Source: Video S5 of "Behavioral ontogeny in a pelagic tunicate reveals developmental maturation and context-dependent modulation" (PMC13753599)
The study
The authors film larvae, juveniles and adults of the planktonic tunicate Oikopleura dioica, track body points with DeepLabCut, and sort short stretches of movement into clusters by unsupervised analysis. Adults secrete a filtration structure, the house, around the trunk; they were recorded inside it and then after being forced out of it.

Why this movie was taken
It is an example of adult behaviour assigned to one of the clusters, number 6. Wild-type-derived day 5 animal, sex not determined, no genetic label. Single panel, infrared (850 nm) illumination, monochrome camera; grey levels show only light and dark, with a pale background here. Houses were marked by adding Synechococcus cyanobacteria. Circular agarose arena 10 mm across and 3 mm deep, in filtered sea water. Recorded at 30 frames per second, about 11.56 µm per pixel in the original recordings; the clip's playback rate is not stated and no clock is printed. Unsure: the video title says "in-house", but the main text cites it when discussing out-of-house adults.

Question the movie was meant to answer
What do the body, tail and path of an adult do during behaviour assigned to this cluster?

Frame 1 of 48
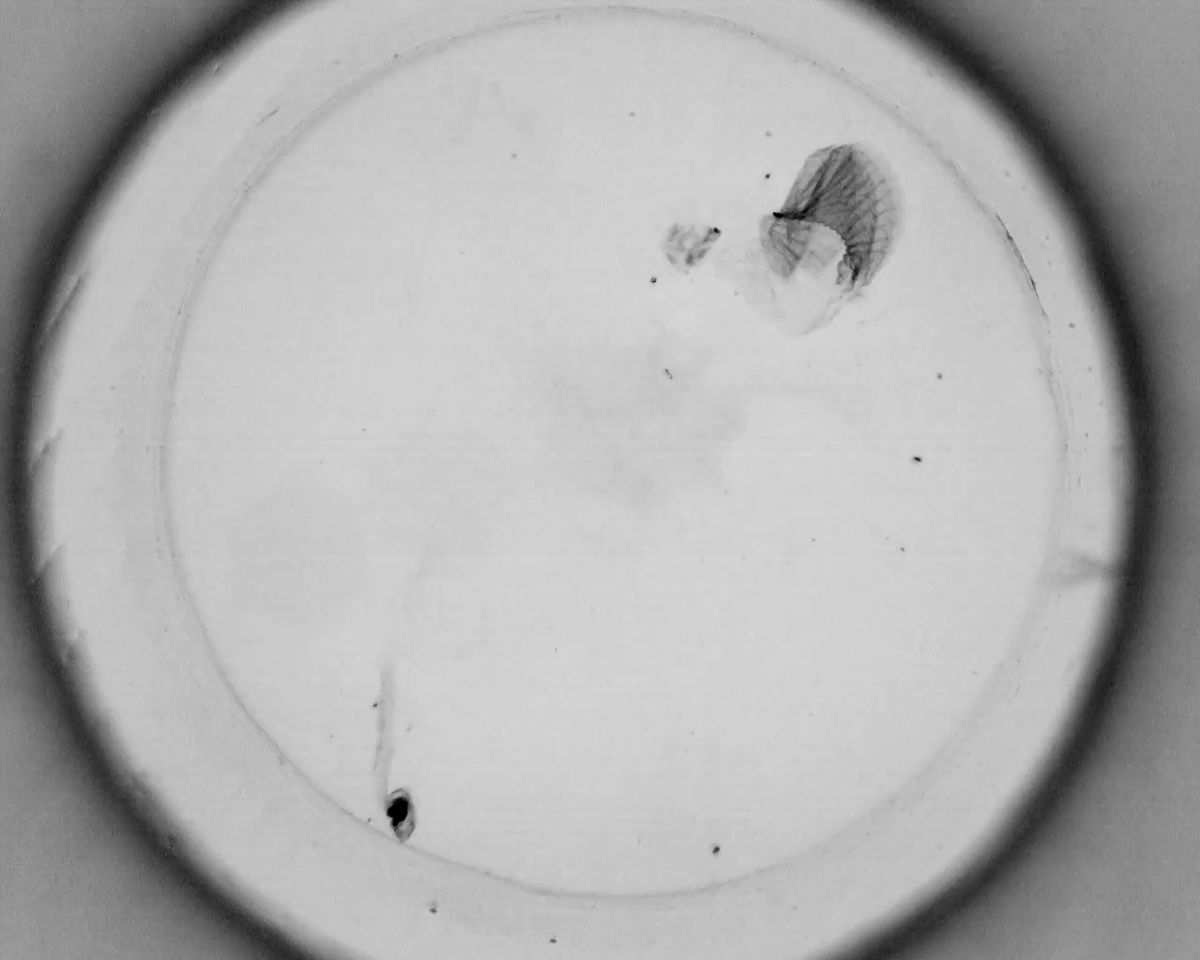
The subject is an adult *Oikopleura dioica*, a tunicate that keeps its tail for life. Its compact trunk holds the pharynx, gut and gonad, and the tail carries a notochord, a nerve cord and flanking bands of muscle. The trunk epithelium secretes the house, a mucous structure of cellulose and proteins. In a housed adult, tail beats pump water through the filters, which concentrate food particles for the mouth; outside the house, the same muscles drive swimming. The experiment asks which tail bends, trunk movements and path make up cluster 6.

Here the animal appears to be out of its house. Its trunk lies close to the arena wall, with the pale tail extending back toward the interior, and no inflated house is visible around it. A ribbed, fan-like structure lies far across the arena with no animal inside: most likely a discarded house whose filters are outlined by trapped Synechococcus. This favours the out-of-house reading over the title's "in-house". The very dark mass in the trunk is probably the food-filled gut, and the paler rim could be gonad, epithelium or an uninflated house rudiment. The tail is nearly straight, but one frame cannot show whether it is resting or caught mid-beat.

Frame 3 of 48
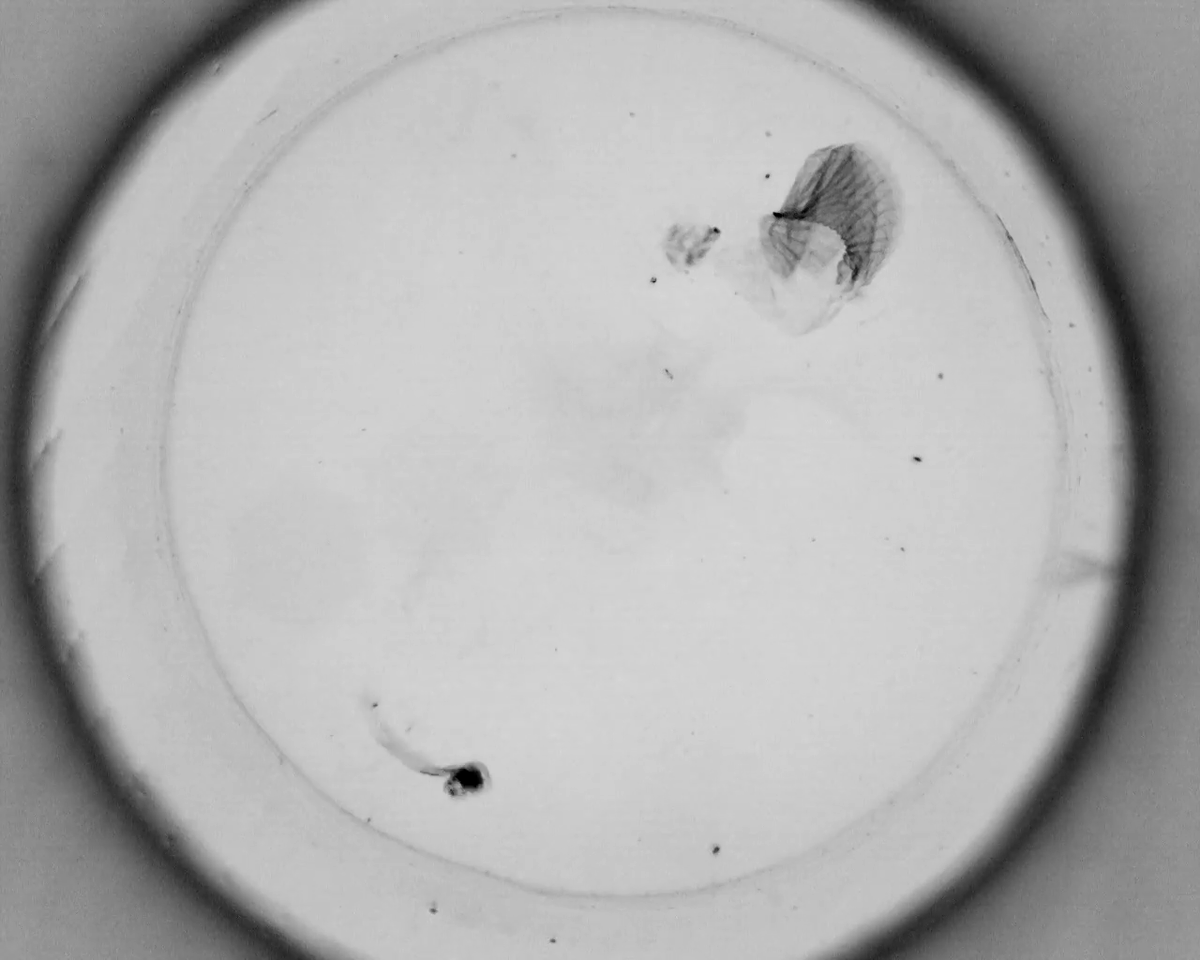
The adult is swimming: the tail muscles bend the tail hard and the trunk then moves away from the wall. At first the tail curls into a deep hook while the trunk turns but barely travels. The trunk then advances roughly 0.7 mm, more than its own length, with the tail trailing in a shallower curve of opposite sense. That reversal fits alternating contraction of the two muscle bands, though rolling of the animal could also flip the apparent curve. In appendicularians generally, the notochord resists shortening, so one-sided contraction becomes bending that pushes water backward.

Part of the hooked tail darkens, probably because this flat ribbon is turned edge-on, and the gut and paler trunk tissues change their relative positions, so the body is probably rolling or pitching too. The discarded house stays put, which strengthens the out-of-house reading. The straight tail at the start was therefore probably a brief pose; tail beats between frames may be missed, so beat rate remains unknown.

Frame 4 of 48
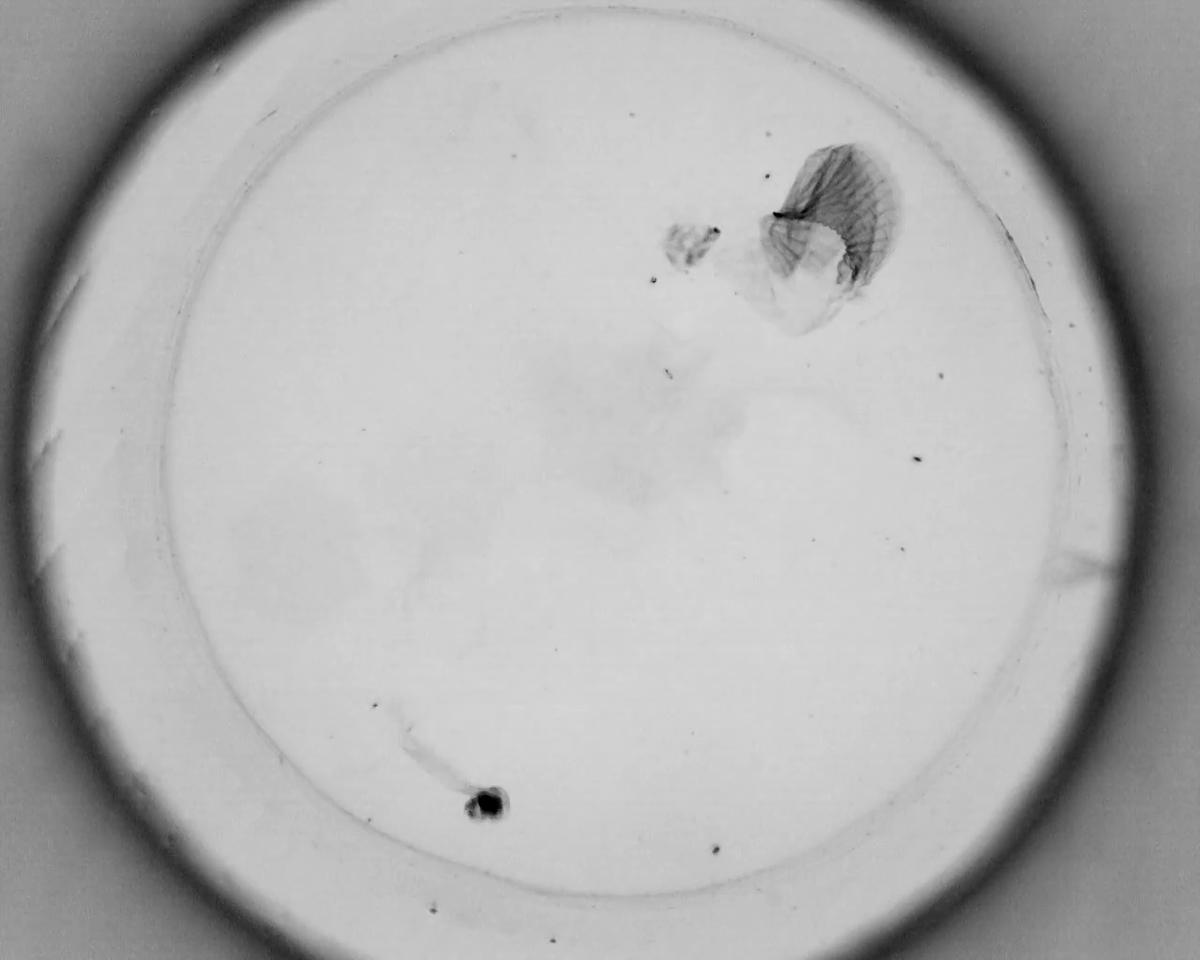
The adult keeps swimming, but with a shorter step and a straighter tail. The trunk advances about 0.35 mm, a little over half its own length, and the tail follows it. Having first left the wall, the animal now heads obliquely back toward it, so its path is curving rather than crossing the open arena.

The bend at the tail base has largely opened, leaving the tail almost in line behind the trunk. This fits the contracted muscle band relaxing or the opposite band starting to pull, while the notochord's stiffness helps straighten the tail. The animal could be gliding on earlier thrust or passing mid-beat; one interval cannot separate these.

The dark edge at the tail base has gone and the tail looks uniformly pale, probably because the ribbon has turned more face-on. The gut and paler trunk tissue keep nearly the same arrangement, so any roll of the trunk is small.

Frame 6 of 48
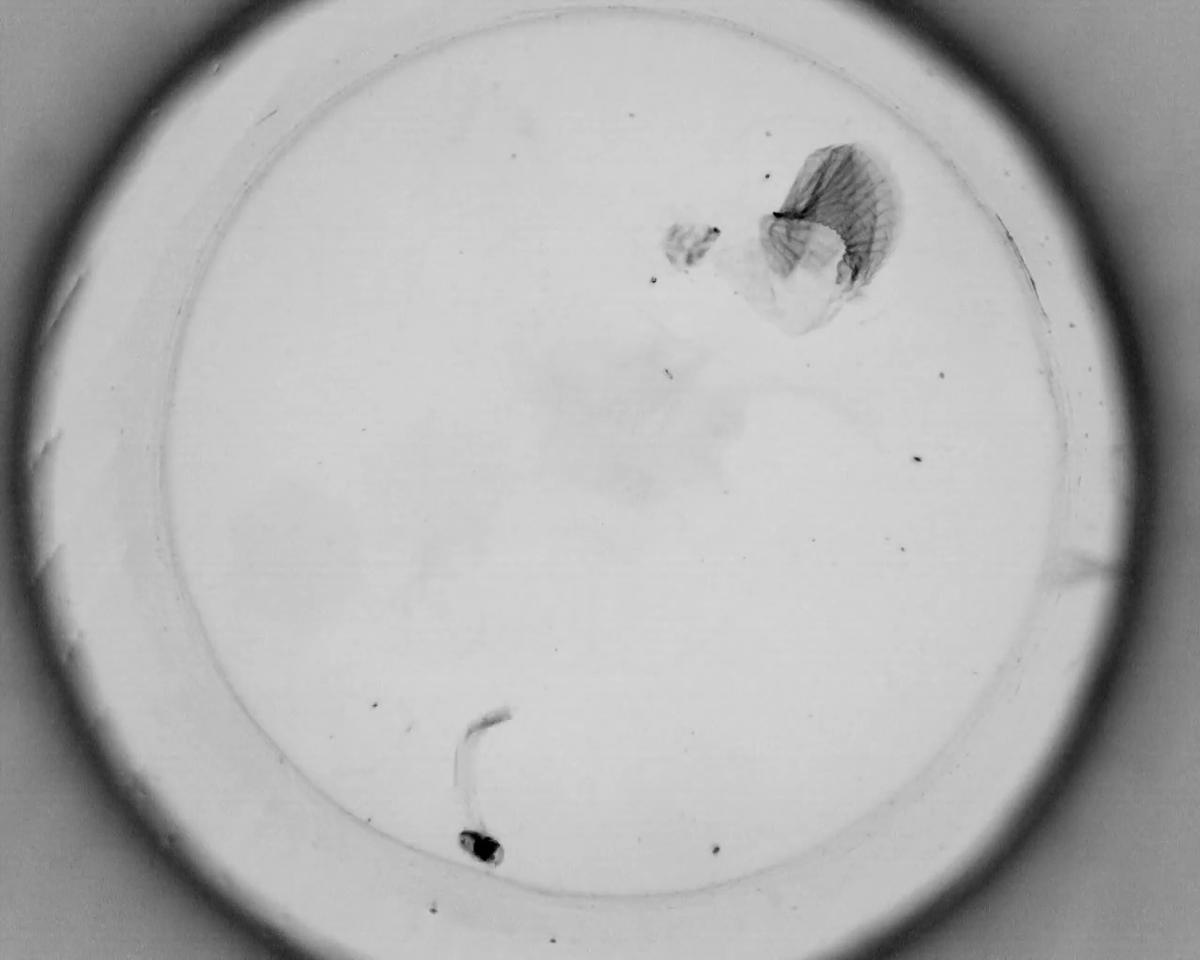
The adult is still beating its tail actively as it swims on to the arena wall, so gliding alone no longer explains its progress. The trunk advances about one trunk length in two similar steps. The tail first hooks sharply at its base beside the trunk; then the base straightens and a strong bend appears near the tip. This order fits a bend travelling tailward, as muscle activation does in other swimming chordates, but two separate beats sampled once each would look the same.

The trunk swings with the tail, and its gut and paler tissues rearrange between views, so the body is yawing and probably rolling. With no house to steady it, the small trunk probably recoils against each tail stroke. The trunk finally lies at an angle to the tail base, as expected for a tail that inserts on the trunk's underside. The distal tail darkens, probably because the ribbon twists edge-on there.

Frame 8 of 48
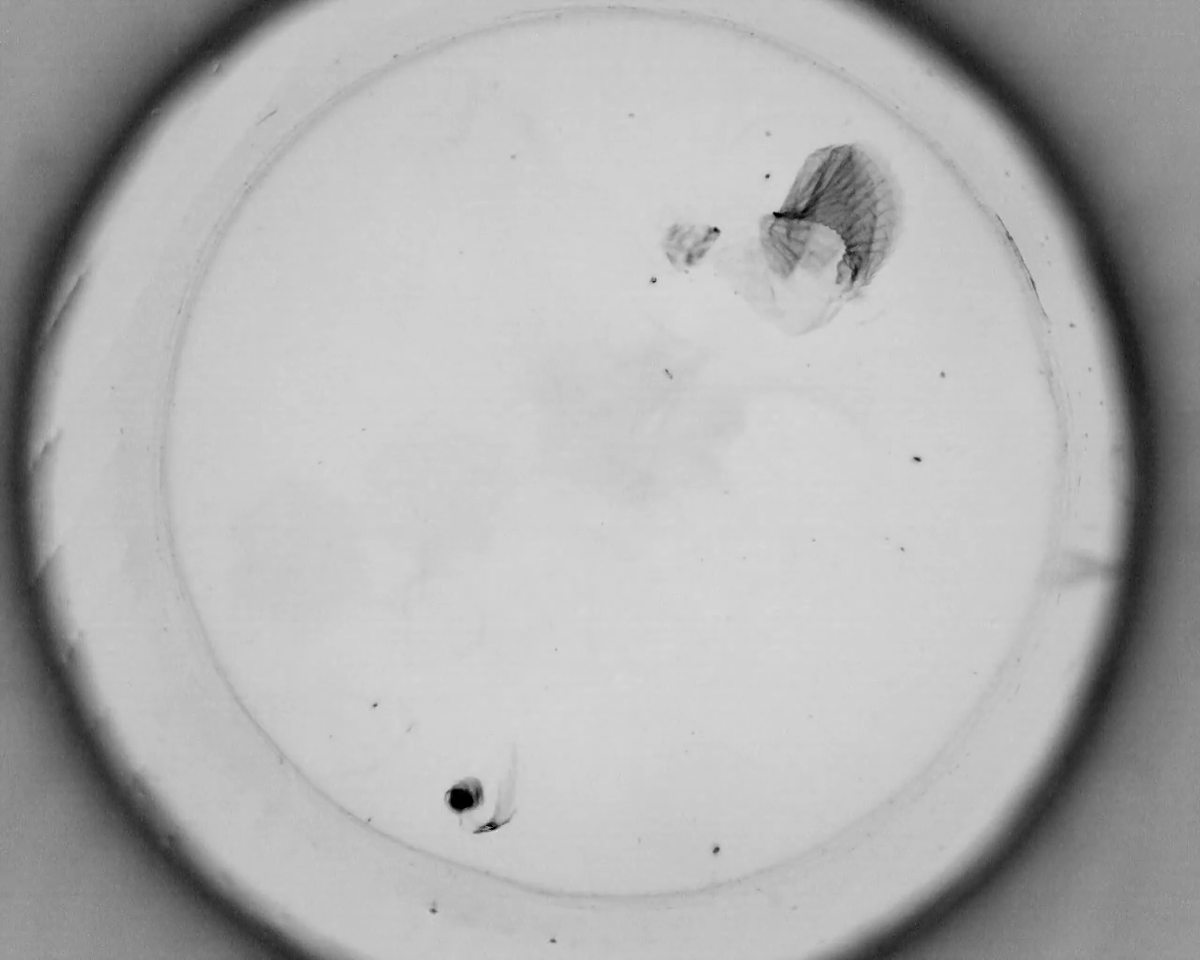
The adult jerks away from the arena wall with a strong tail stroke. The trunk first swivels almost in place, bringing it closer to the line of the tail, and the bend near the tip persists. The trunk then jumps about 0.6 mm back toward the interior, roughly its own length, while the tail sweeps round to its wall side and folds into a tight hook. Contraction along one muscle band probably bends the notochord this way, pushing water wallward and kicking the small trunk inward. The gut still lies on the wall side of the trunk, so the body has yawed but not turned to swim away.

The trunk now looks rounder, with the gut as a compact disc, so the body has probably pitched toward an end-on view. The dark fold of the tail suggests that the ribbon twists as it bends.

Touch may have triggered the stroke: in *Oikopleura*, mechanosensory Langerhans cells at the rear of the trunk trigger escape when stimulated (PMC3682859). Contact is not resolved here, however, and continued beating beside a wall could displace the animal without a sensory response.

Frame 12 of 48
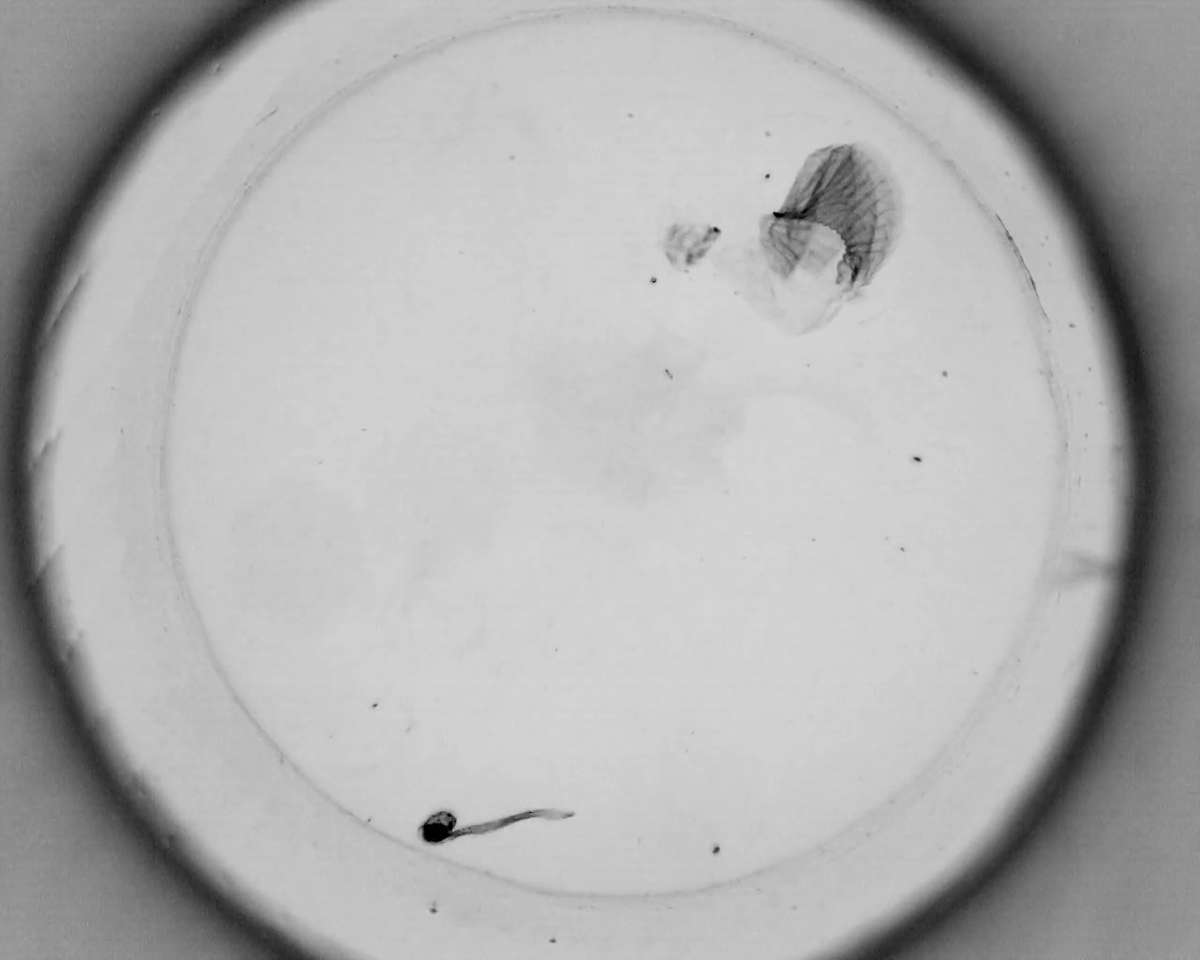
The adult keeps beating its tail beside the wall, but most of the effort now rocks the body rather than carrying it forward. The trunk swings wallward, back toward the interior, then wallward again, covering about 1.2 mm for a net shift of roughly 0.45 mm, about three-quarters of a trunk length. The tail opens from its hook, hooks again on the same side through two successive views, then extends almost straight. The trunk lies nearer the wall when the tail is extended and farther in when it is hooked, as expected if the small trunk recoils against the tail stroke.

No opposite hook appears, so the strokes may be biased to one side, with the notochord's elasticity helping straighten the tail, or sampling may have missed the other half-beat. The gut and paler tissue keep rearranging, so the trunk is probably still rolling or pitching.

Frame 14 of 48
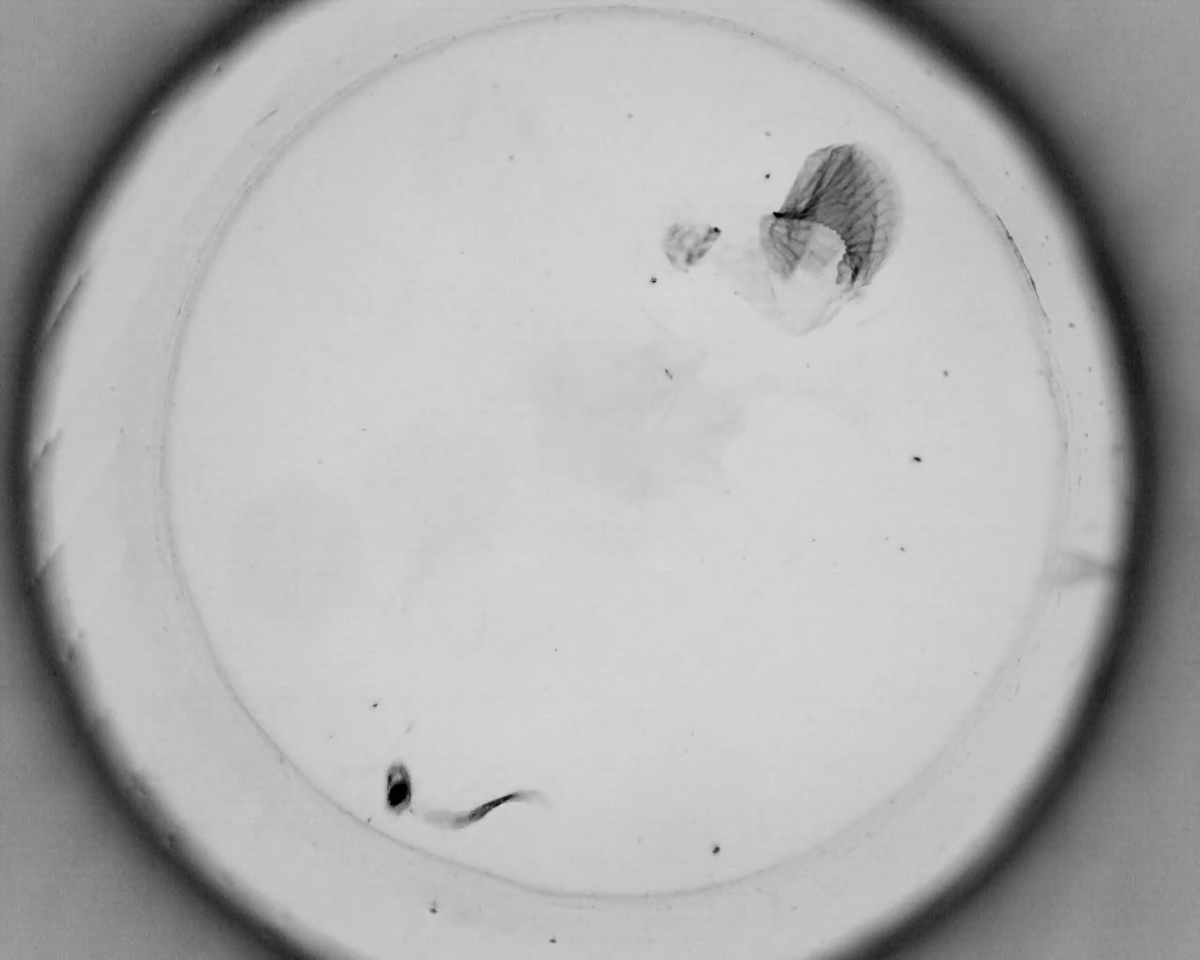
The adult's tail now bends both ways, and the second stroke drives the body forward as well as turning it. The tail first arches to the interior side while the trunk swivels near the wall, shifting only about 0.2 mm. The tail then sweeps to the wall side, and the trunk jumps roughly 0.8 mm, mostly along the wall and slightly inward. Its paler end points obliquely ahead, with the gut nearer the tail. Pushing water wallward would thrust the trunk inward, so recoil can explain the inward part, but most of this jump is real progress.

The interior arch weakens the earlier suggestion of one-sided strokes, although rolling could reverse the apparent curve. The final tail is a shallow S, with bends of opposite sense along its length. This supports a bend passing tailward, probably through alternating contraction of the two muscle bands. The faint tail base beside the trunk is probably thin, face-on or motion-blurred ribbon, not a detached tail.

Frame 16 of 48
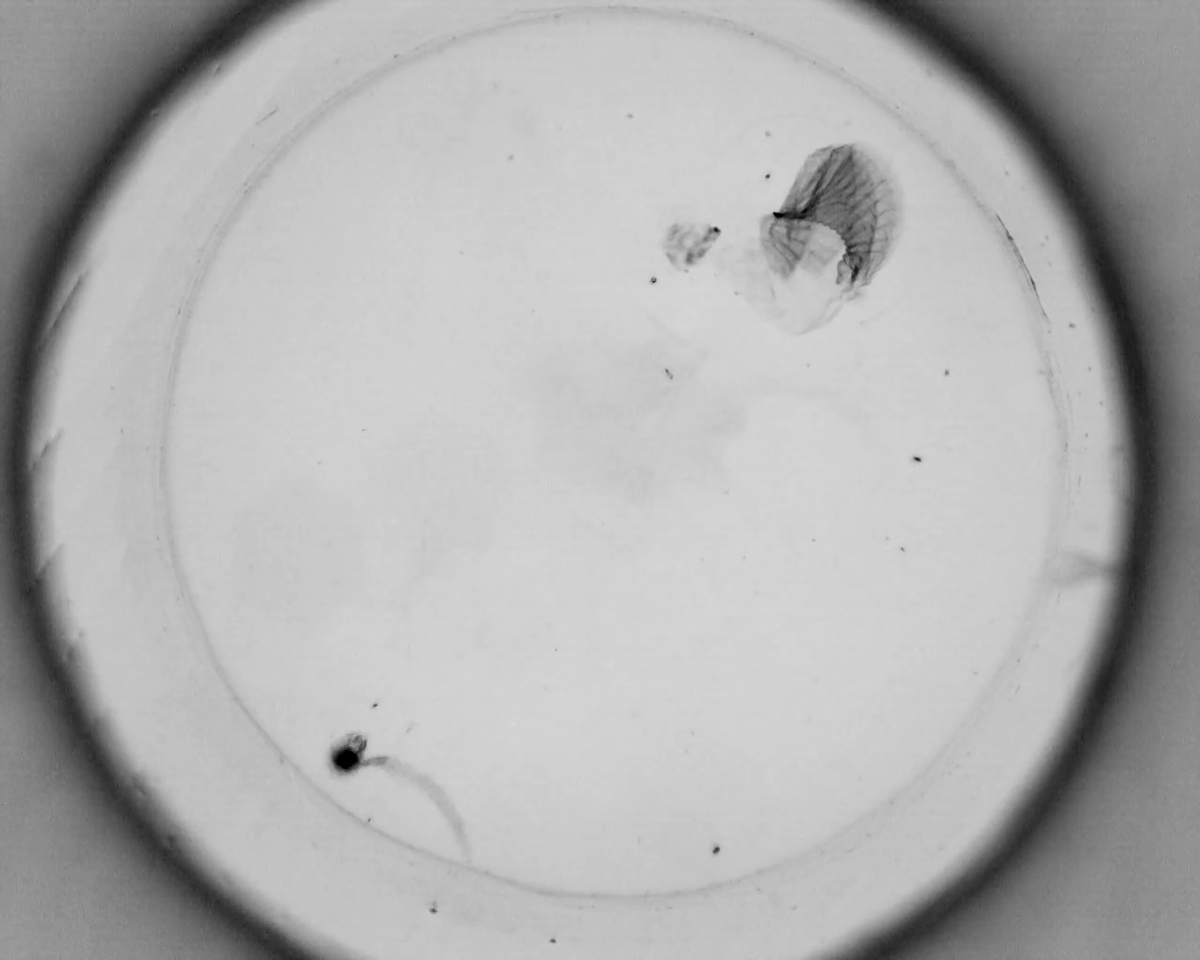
The adult turns its beating into travel along the wall: the trunk first shifts about 0.25 mm, partly wallward, then about 0.45 mm along the wall, a little more than a trunk length in all. Meanwhile the shallow S in the tail gives way to an arch bulging toward the interior, which deepens into a smooth C as the tip swings close to the wall. The proximal tail has reversed its bend, as expected if the opposite muscle band now pulls against the notochord. The sweeping tail probably pushes water backward and propels the trunk.

The dark stretch lies halfway down the tail at first, then at its base, while the rest turns pale. The ribbon's twist has therefore probably changed along its length, so some apparent bending may be rotation. The base now visibly joins the trunk beside the gut, confirming that the earlier gap was optical.

The paler lobe now stands out to the interior side of the gut, across the line of travel, so the trunk is being carried partly sideways. It is probably yawing and rolling passively as the tail drives it.

